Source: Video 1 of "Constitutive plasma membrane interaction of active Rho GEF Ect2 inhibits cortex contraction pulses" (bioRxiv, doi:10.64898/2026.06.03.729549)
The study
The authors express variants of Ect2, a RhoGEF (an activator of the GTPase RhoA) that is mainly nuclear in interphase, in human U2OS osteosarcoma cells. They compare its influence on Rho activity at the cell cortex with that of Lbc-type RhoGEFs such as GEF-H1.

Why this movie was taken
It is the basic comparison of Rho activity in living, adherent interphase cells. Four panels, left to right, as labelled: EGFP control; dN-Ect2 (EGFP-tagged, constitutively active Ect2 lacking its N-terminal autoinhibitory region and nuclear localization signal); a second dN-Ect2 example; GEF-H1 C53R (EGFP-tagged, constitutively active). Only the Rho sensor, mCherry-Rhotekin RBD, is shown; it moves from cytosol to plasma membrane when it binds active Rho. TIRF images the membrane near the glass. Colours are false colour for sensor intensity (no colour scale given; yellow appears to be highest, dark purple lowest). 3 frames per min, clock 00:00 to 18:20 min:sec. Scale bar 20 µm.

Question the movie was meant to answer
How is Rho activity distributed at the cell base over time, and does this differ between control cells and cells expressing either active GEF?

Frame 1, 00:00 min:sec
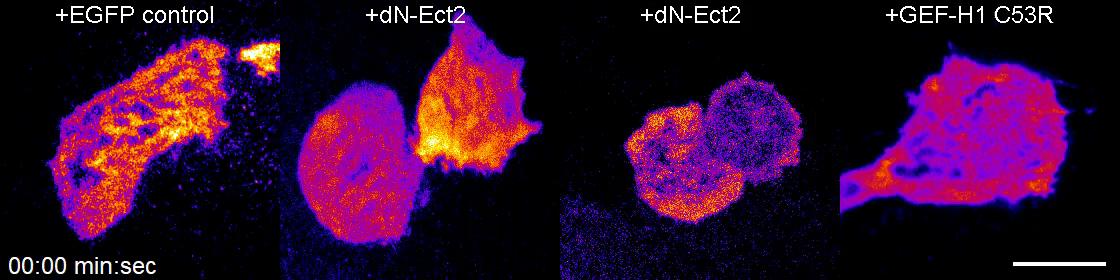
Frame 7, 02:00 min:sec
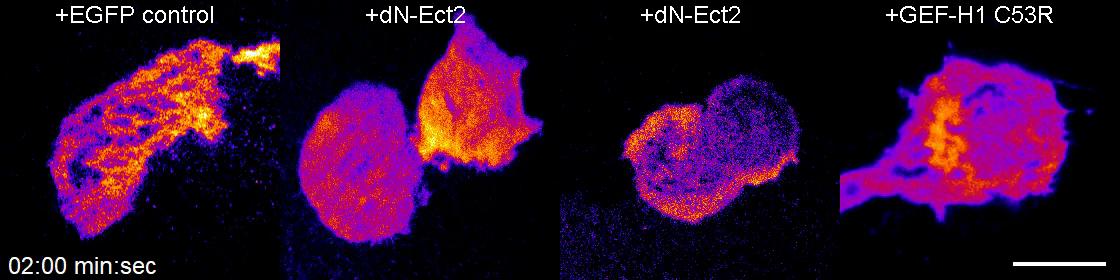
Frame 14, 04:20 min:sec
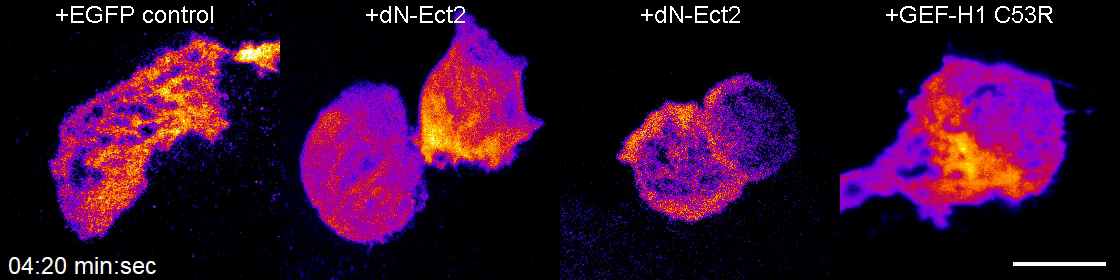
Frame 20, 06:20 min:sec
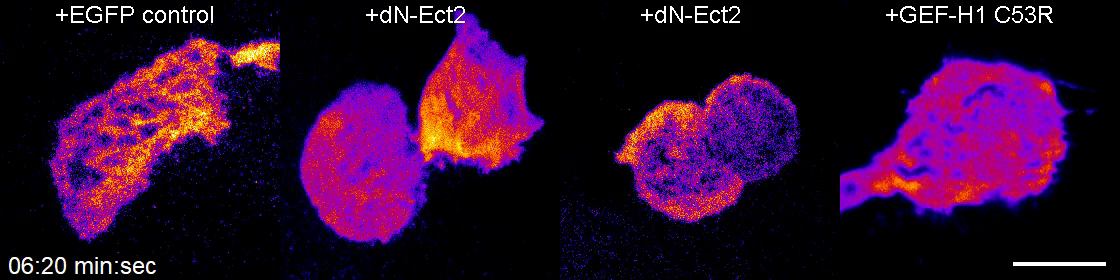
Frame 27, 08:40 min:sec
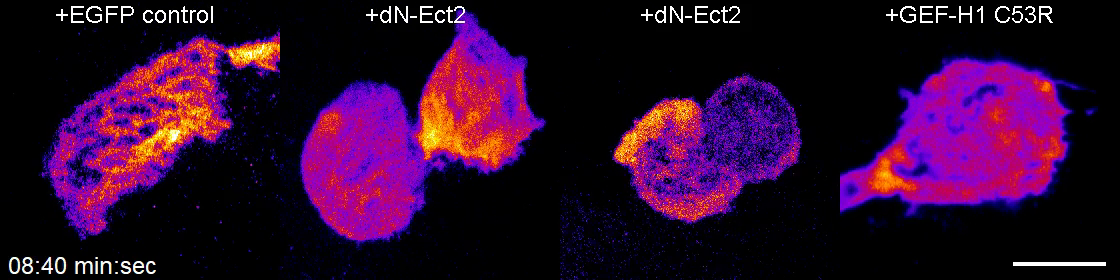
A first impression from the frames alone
A Rho-active band circles an interphase dN-Ect2 cell edge in one direction for about two laps. Frames: the band is on the lower outer margin near 02:00, the border near 04:20, and the upper free margin near 06:20. It is weak on the far margin near 08:20-08:40 and back on the lower outer margin by 11:00. The border (about 13:00-13:20), upper margin (about 15:00) and far side follow in the same order. A lap takes about 9 min. Established: excitable or oscillatory media on a closed edge can support rotating waves, and Ect2 drives Rho waves in dividing and oocyte cortex. Inference: freeing Ect2 from the nucleus may allow an edge-confined rotating Rho state unlike the local bursts seen with GEF-H1. Ect2 itself is not shown, so self-recruitment is not established.

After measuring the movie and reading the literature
Rho wave circles the edge of Ect2 cells
In a cell made to carry an always-on form of Ect2, a band of Rho activity runs round the attached edge in one direction about every nine minutes; this is real, but the source paper already reports it and marks it with arrows on this same cell.

Untested first: this cell has no membrane reference or Ect2 channel, and I found no ROCK, myosin or actin block of the wave in the text read. So the motion is measured, but its mechanism is not.

The smaller cell of the second dN-Ect2 pair (1 cell, 2 laps) carries a Rho-active band that circles its attached edge. Along the rim the signal forms one unbroken track, clockwise on screen, 8.8 min per lap, 2.09 laps, 46 times more power in that direction than the other. The first reader's timings hold. Controls are not featureless: GEF-H1, EGFP and partner rims also exceed their shuffled limits, but without a dominant direction (ratios 1.0 to 1.6) and with at least tenfold less power. Frames are not repeated.

Rotation was measured in 4 of 7 dN-Ect2 cells: this one, and one each in Movies 3 (myosin), 5 and 6, at 13 to 18 min per lap in the others, three clockwise and one counter-clockwise. Three cells do not rotate: panel 2 here, cell 1 of Movie 3, and the lower cell of Movie 2. These are chosen examples; the paper's own count is about 15% of dN-Ect2 cells and none with EGFP, wild type or catalytic mutant.

In the one three-channel cell, Movie 6, Ect2 is lowest where Rho and myosin are highest (179 degrees). That argues against a purely optical cause, and against Ect2 simply gathering at active Rho, although the paper finds Rho binding is needed. 'Edge-confined' is also too strong: the interior follows at about half the amplitude, and in Movie 6 the wave reaches the inner zone. An excitable or oscillatory medium is inference.

The finding is in the source paper. Fig. 1D shows this very pair with arrows on this cell; Figs 3 and S3 add myosin, rocking and antiphase. Figs 2, 4, S1 and S2 do not add a circling wave. Ect2-linked Rho waves, including spirals with RGA-3/4, are known in oocytes. Left as new are the lap time, the rim kymograph and the mixed direction.

One leftover: the partner's free edge shows one slower opposite sweep of about half a lap. Its order in angle is beyond shuffling, and two control cells lack it, but it appears only in the later part of the movie and once. It shows that this neighbour did not follow the 8.8 min wave, and no more.

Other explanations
1. Contact or thickness change sweeping round: 0.07 as sole cause. For: the cell rocks in Movie 4, there is no membrane reference, and edge radius tracks the signal (confounded). Against: in Movie 6 Ect2 falls where Rho and myosin rise (179 degrees); that is 1 other cell, and Ect2 is not a neutral marker, so a part contribution remains. 2. Two fixed zones alternating: under 0.01; continuous track, ratio 46.5. 3. Show-through from the brighter partner at the border: under 0.03; the band also runs along free margins, and the partner has other timing. 4. Display, bleaching or repeated frames: under 0.01 (no comparable one-way track in 3 other panels). 5. Mitotic cell: under 0.1; no nuclear marker for this cell, untested.

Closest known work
Nearest: the source preprint 10.64898/2026.06.03.729549 (opened in part): same cell, wave and direction. Left as new: lap time, second lap measured, rim kymograph, mixed direction (3 to 1), and one half-lap sweep in the partner. Nearest other paper opened: PMC9206115 (passages): non-importable Ect2 gives isolated low-amplitude Rho waves in frog oocytes, and spiral waves with RGA-3/4; same GEF and wave class, but a large oocyte cortex and no lap round an adherent edge. PMC7710677 (opened by keyword): GEF-H1/Rho pulse network; its U2OS analysis strips peripheral pixels and targets central areas; no rotating wave found. PMC12404997 (opened by keyword): cytoplasmic Ect2 in confined interphase cells; no rotation found. Abstracts only, not opened: PMC4905281, PMC8484676 (Ect2-related Rho waves in oocytes and embryos, model), PMC7380942 (RhoA/Rac1 waves in migration), PMC4289068 (spiral dorsal ruffles on disk-shaped fibroblasts).

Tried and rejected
First kymograph: outline threshold too high, radius cut to about 26 px at many angles; redone, same period. Frame-order shuffle of unwrapped phase: the observed total of 745 degrees did not beat it (95th percentile 1547), but random phase steps accumulate, so the null is invalid and was replaced. First Movie 3 quiet-cell centre was wrong; redone (ratio 1.0, amplitude 0.017). Edge motion against Rho dropped as confounded. Whole-rim partner measure contaminated by the shared border; only its free arc used. My earlier by-eye mention of slow edge changes in Movie 2 is not supported as a wave by measurement.

